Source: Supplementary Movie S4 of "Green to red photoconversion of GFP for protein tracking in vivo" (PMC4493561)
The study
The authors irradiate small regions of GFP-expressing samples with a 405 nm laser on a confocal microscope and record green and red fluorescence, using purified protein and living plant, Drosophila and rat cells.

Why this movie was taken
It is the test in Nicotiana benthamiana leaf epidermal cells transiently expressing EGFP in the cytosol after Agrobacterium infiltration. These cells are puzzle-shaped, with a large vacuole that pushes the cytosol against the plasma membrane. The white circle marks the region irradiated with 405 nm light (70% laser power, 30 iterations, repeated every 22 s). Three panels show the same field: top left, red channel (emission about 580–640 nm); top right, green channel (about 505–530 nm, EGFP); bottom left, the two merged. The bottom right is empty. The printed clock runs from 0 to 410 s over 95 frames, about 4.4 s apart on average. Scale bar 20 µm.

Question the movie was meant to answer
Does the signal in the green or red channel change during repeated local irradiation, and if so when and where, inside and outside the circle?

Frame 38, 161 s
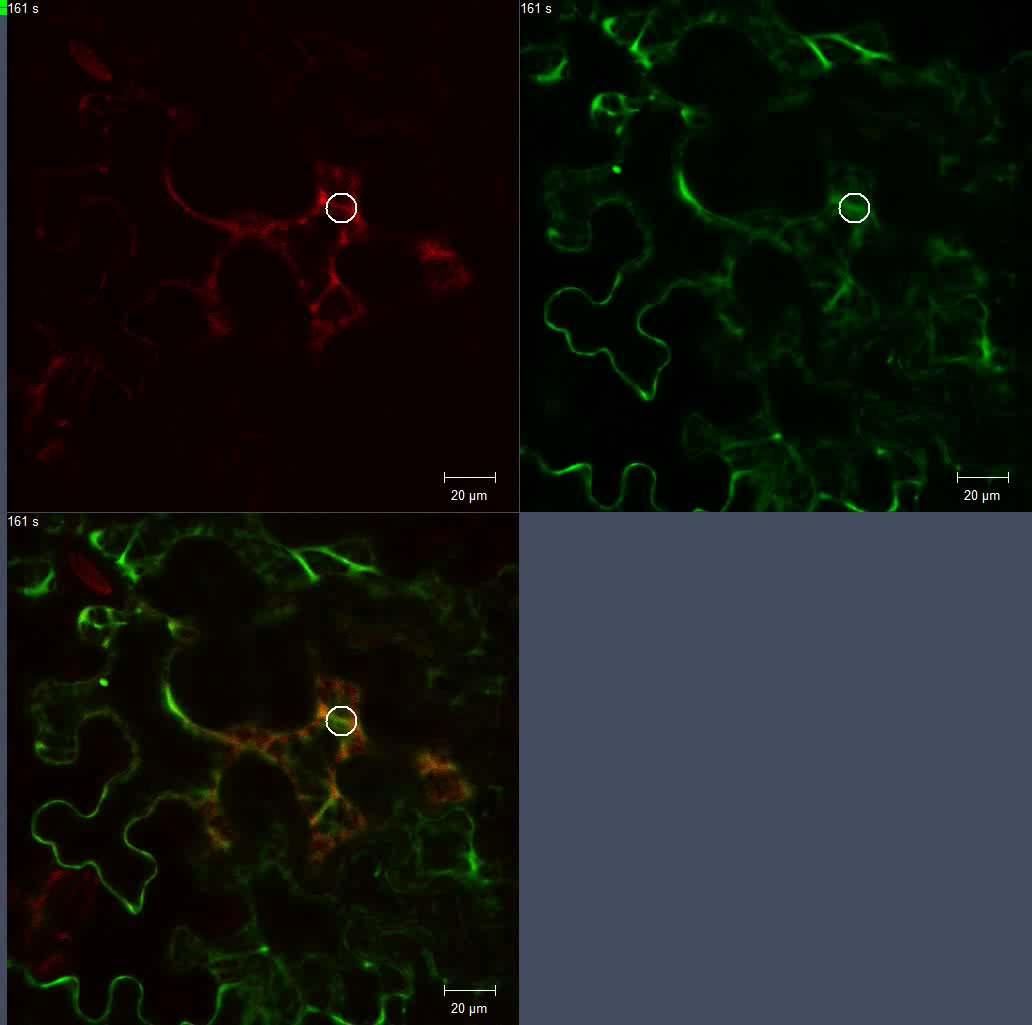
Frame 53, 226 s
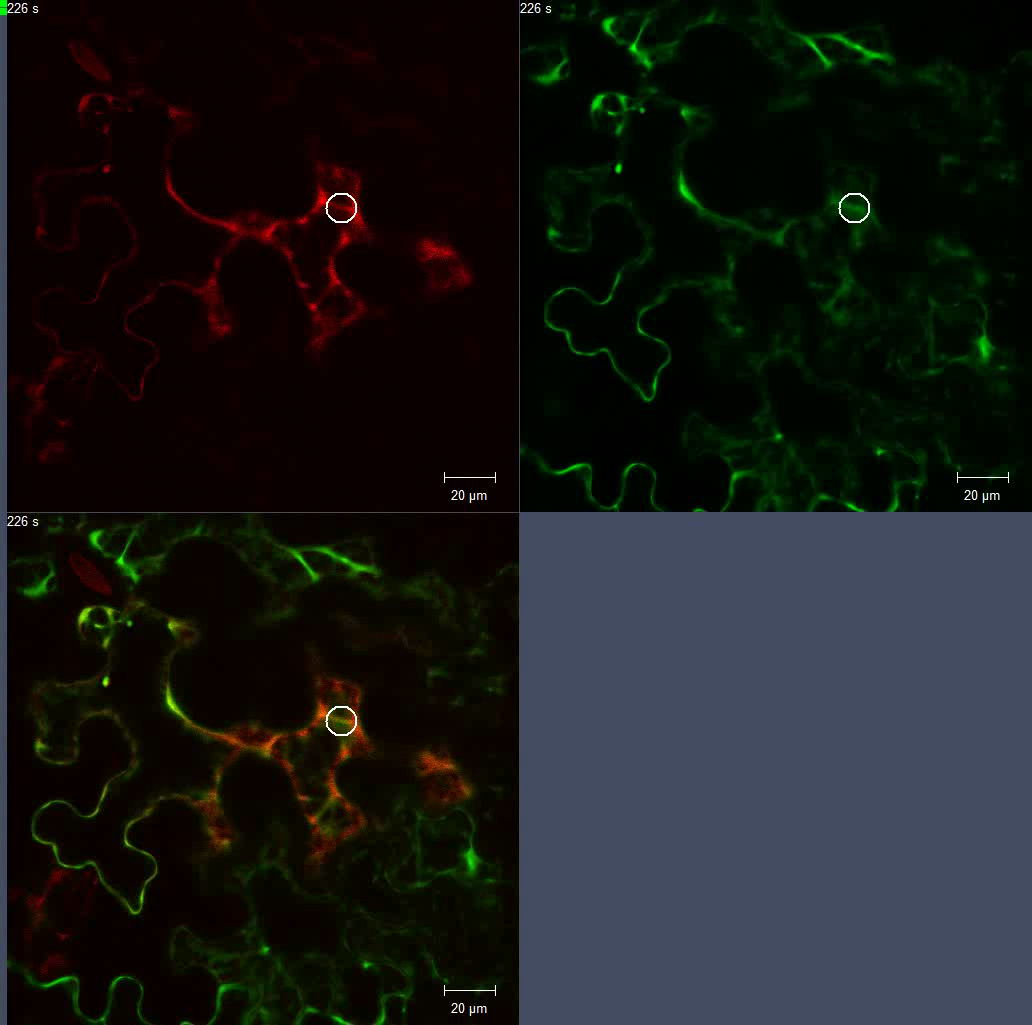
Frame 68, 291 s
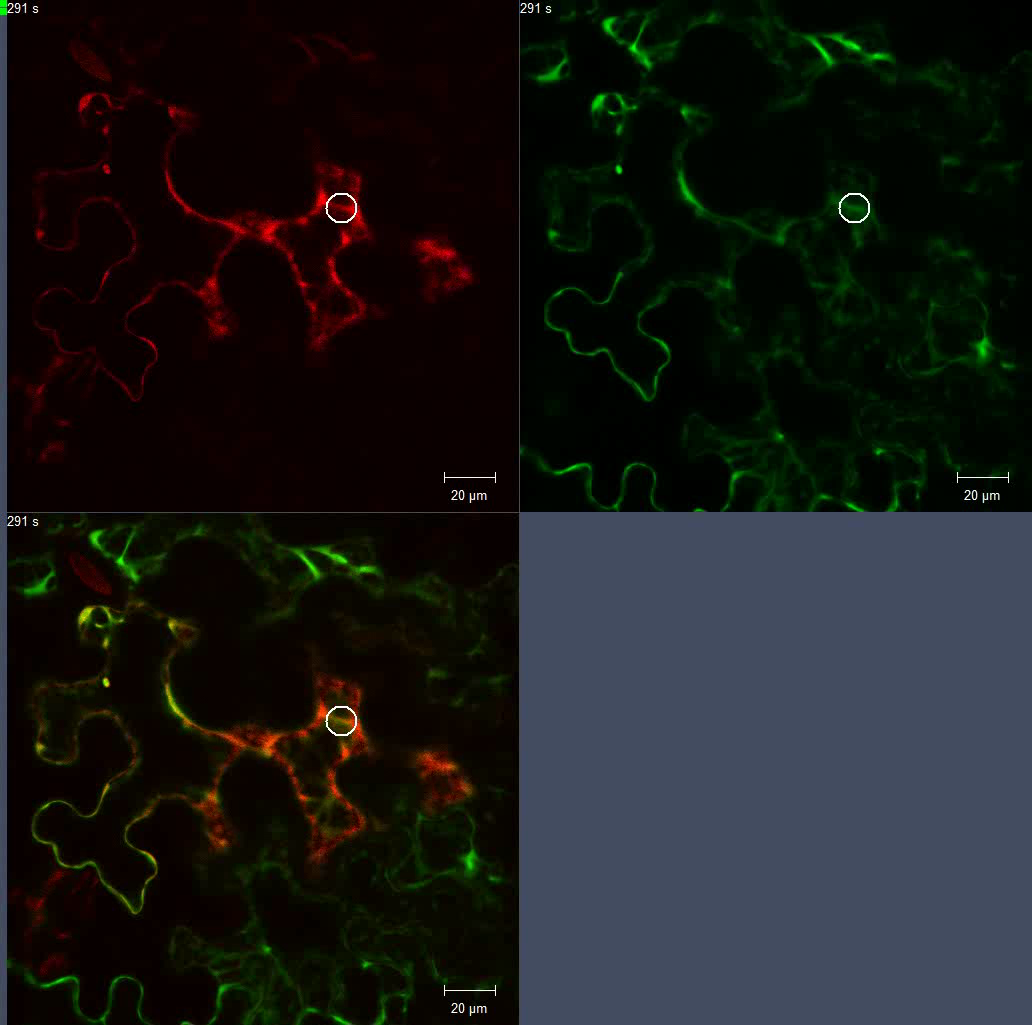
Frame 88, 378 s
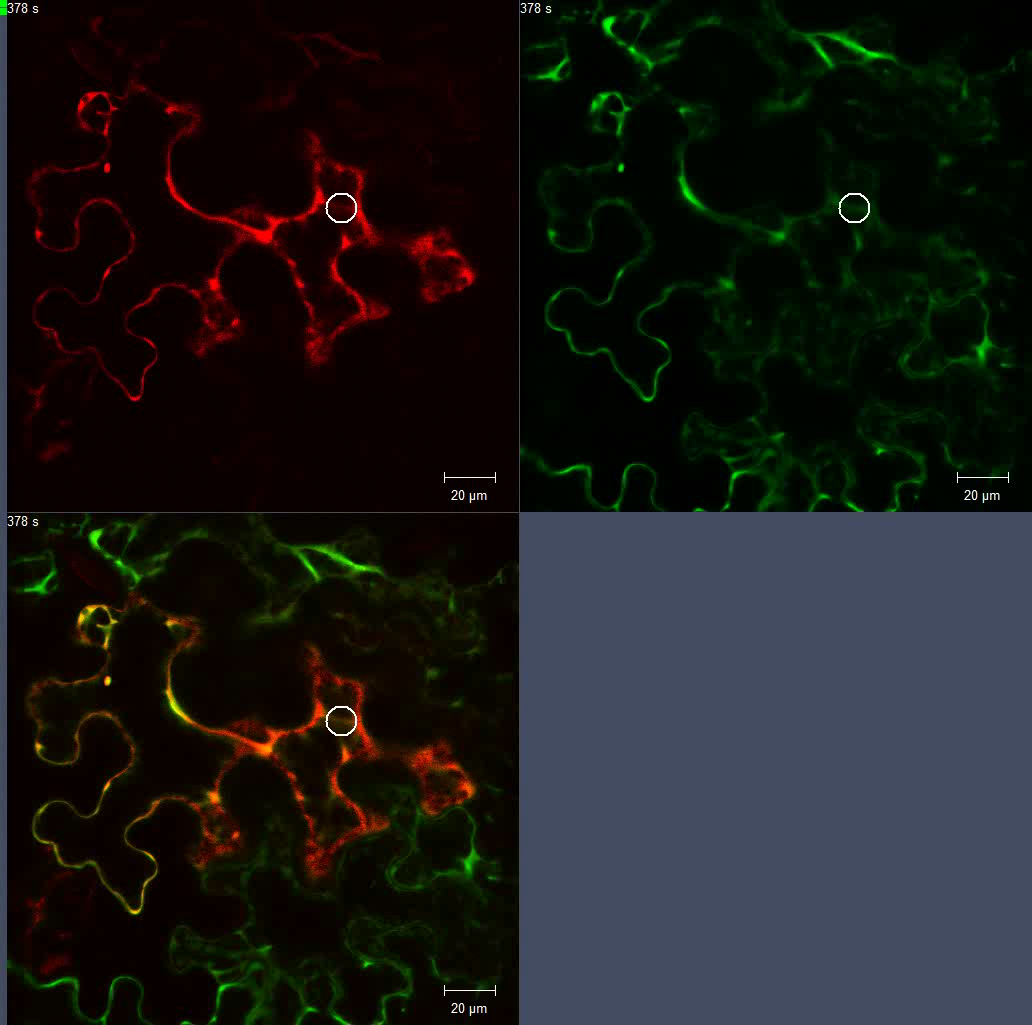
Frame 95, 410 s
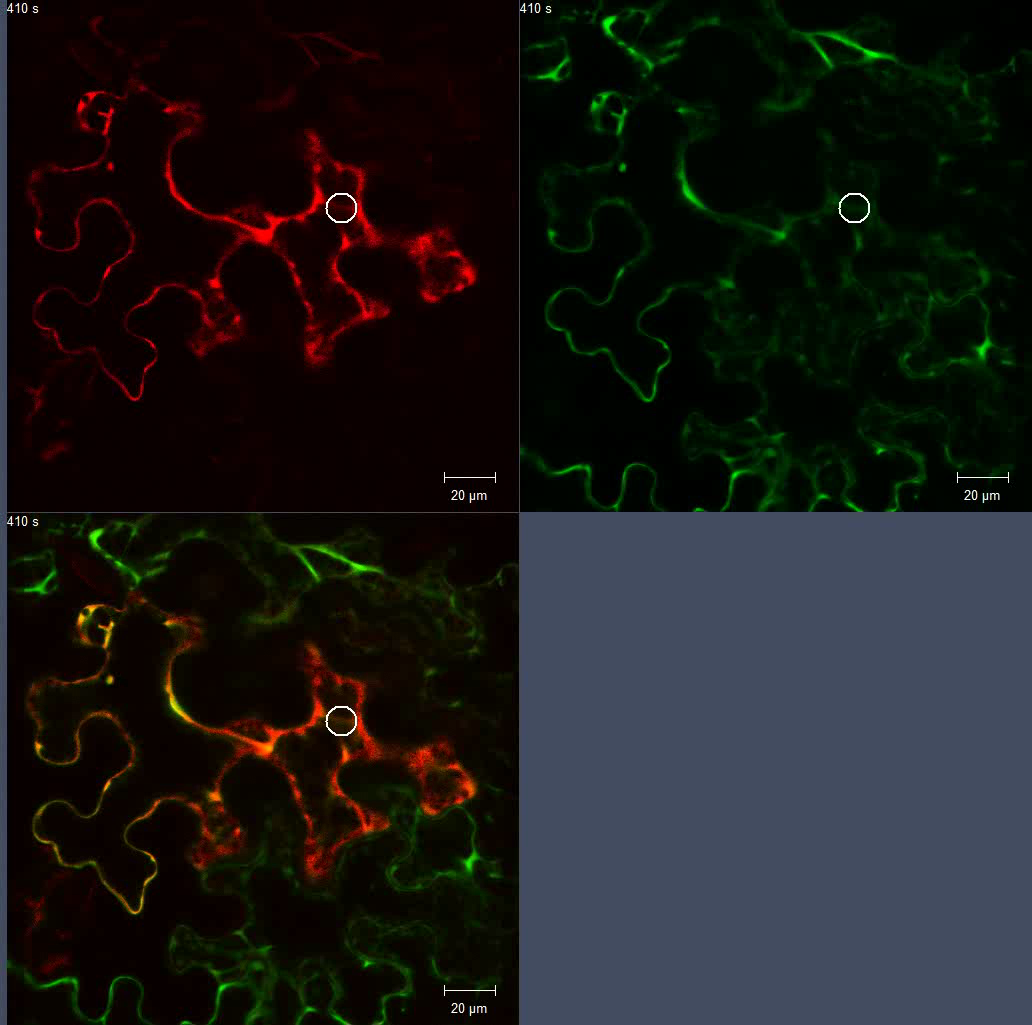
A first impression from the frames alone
The red form fills one connected cytosol and draws the territory of a single cell. The frames show red extending from the target along the arch-shaped rims, then along the whole lobed outline and small ring, while EGFP-positive cells directly next to reddened cytosol stay without visible red for about 400 s. Before irradiation, EGFP alone did not show which outlines belonged together. A plain EGFP line might therefore serve as a tracer of cell shape, continuity and cell-to-cell coupling without a dedicated photoconvertible protein. That it is one cell is inference, because an open group of linked cells could look similar.

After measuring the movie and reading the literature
Reddened GFP fills one territory; one neighbour reddens faintly
In the one leaf cell irradiated here, green protein turned red at one spot spread over about 175 µm of what is probably a single puzzle-shaped cell in 7 minutes while green cells below and to the right stayed green, but green cytosol above slowly became faintly red, which the first reading missed.

A leaf epidermal cell is mostly vacuole, with a thin skin of cytosol along its wall. Protein recoloured at one spot should spread through that skin and be slowed at walls. The first reader said this movie shows that, with neighbours staying green. What is missing comes first: there is no wall stain or z-stack, so 'one cell' is inference, and this is one irradiated territory.

The spread is real. Red beside the circle jumps about 40 grey levels at each of 15 detected pulse steps; arch, island, ring and lobed outline fill with half-times of 157-288 s. The final patch is 175 by 121 µm. All 3 green regions below and to the right gain almost nothing: at 70-80 µm red per green is 1.61 in the territory and 0.01 there. The lower-right border is about 5 µm wide in 3 of 3 profiles.

Three results go against the claim as written. First, neighbours do not all stay green. Upper strands, outside the reader's comparison, rise from 13.5 to 38.7 while background goes from 10.9 to 12.1. The red-on-green slope is 0.24 against 0.02-0.04 for bleed-through, and the rise is not pulse-locked. Leakage through plasmodesmata and out-of-focus conversion fit equally well; a thin link to the target cell is also possible. Second, the ratio inside the territory has local falls to about half within 10 µm and a plateau beyond. They shrink as the left loop catches up, unlike the outer border, and the outline looks continuous, but a leaky internal wall is possible. I lower one cell to about 75%. Third, path length predicts red no better than straight distance, so travel along rims is seen by eye only.

The ER movie repeats the contrast only in part: 3 of 6 regions away from the target cell's outline stay green and 3 redden partly, with ownership unknown. In Fig. 4d, Drosophila cells outside the circle also look red.

The source paper shows this field in Fig. 5b and says the red spreads within the cytosolic space of the cell. Its stated purpose is tracing in existing GFP lines. mEosFP in onion cells and Dendra2 for intercellular movement are older relatives. What remains unreported is a measured neighbour comparison and the faint upper red, visible in the 7 min panel. The core is ordinary; the unequal reddening is a weak lead from one compressed movie.

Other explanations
(1) Territory is two or more well-coupled cells: about 20%. For: the internal falls and plateau above. Against: they are 2- to 3-fold and shrink with time, while the lower-right border is 10-fold or more and persists.
(2) Imaging light, autofluorescence or bleed-through makes the red: about 2%. Against: equally green lower cells gain almost none; pulse-locked rise at target.
(3) Compression hides red in the neighbours: about 3% for the main contrast. Against: at refresh frames the same measure shows -0.7 to +1.1 below and 2-10 above.
Faint upper red: (a) leakage through plasmodesmata, about 35%. For: slow, not pulse-locked, ratio highest nearest the territory (0.44 at 8-16 µm, 0.2 beyond 24 µm). (b) 405 nm light converting an out-of-focus lobe of the upper cell at the circle, then spreading, about 35%; the same evidence fits. (c) strands belong to the target cell by a thin out-of-plane link, about 20%; against: ratio 0.2-0.34 at 40-70 µm, below the outline at 110 µm (0.81). (d) focus, haze or bleed-through, about 10%; against: strand-shaped, slope 0.24 vs 0.04, rising before frame 73.

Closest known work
Nearest: PMC4493561 (opened, source), same experiment and field; left as new only a measured neighbour comparison and the unremarked upper red.
PMC2557004 (passages opened): cytosolic mEosFP converted in an onion epidermal cell, whole cell or region; dedicated protein, no neighbour comparison in the passages read.
PMC3223184 (passages opened): Dendra2 fusions to follow intercellular protein movement in Arabidopsis root; same use, different protein and tissue.
PMC8201399 (passages opened): GFP spreads 1.36 cells on average, about 48 h after infiltration, in N. benthamiana epidermis; same coupling, no conversion, far slower readout.
PMC8358407 (passages opened): epidermal plasmodesmata; context.
PMC7405548, PMC4575167 (abstract only): redding of EGFP and GCaMP.

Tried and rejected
Path length vs straight-line distance: no useful difference. Drift: none. Green bleed-through: slope 0.02-0.04, too small for the upper red. Pulse-locked conversion in upper strands: not seen, but this does not exclude conversion elsewhere in that cell. My earlier statement that there is no obvious ratio step inside the territory: tested and withdrawn. Eight searches found no paper making this neighbour comparison with converted EGFP; titles and abstracts of open papers only.

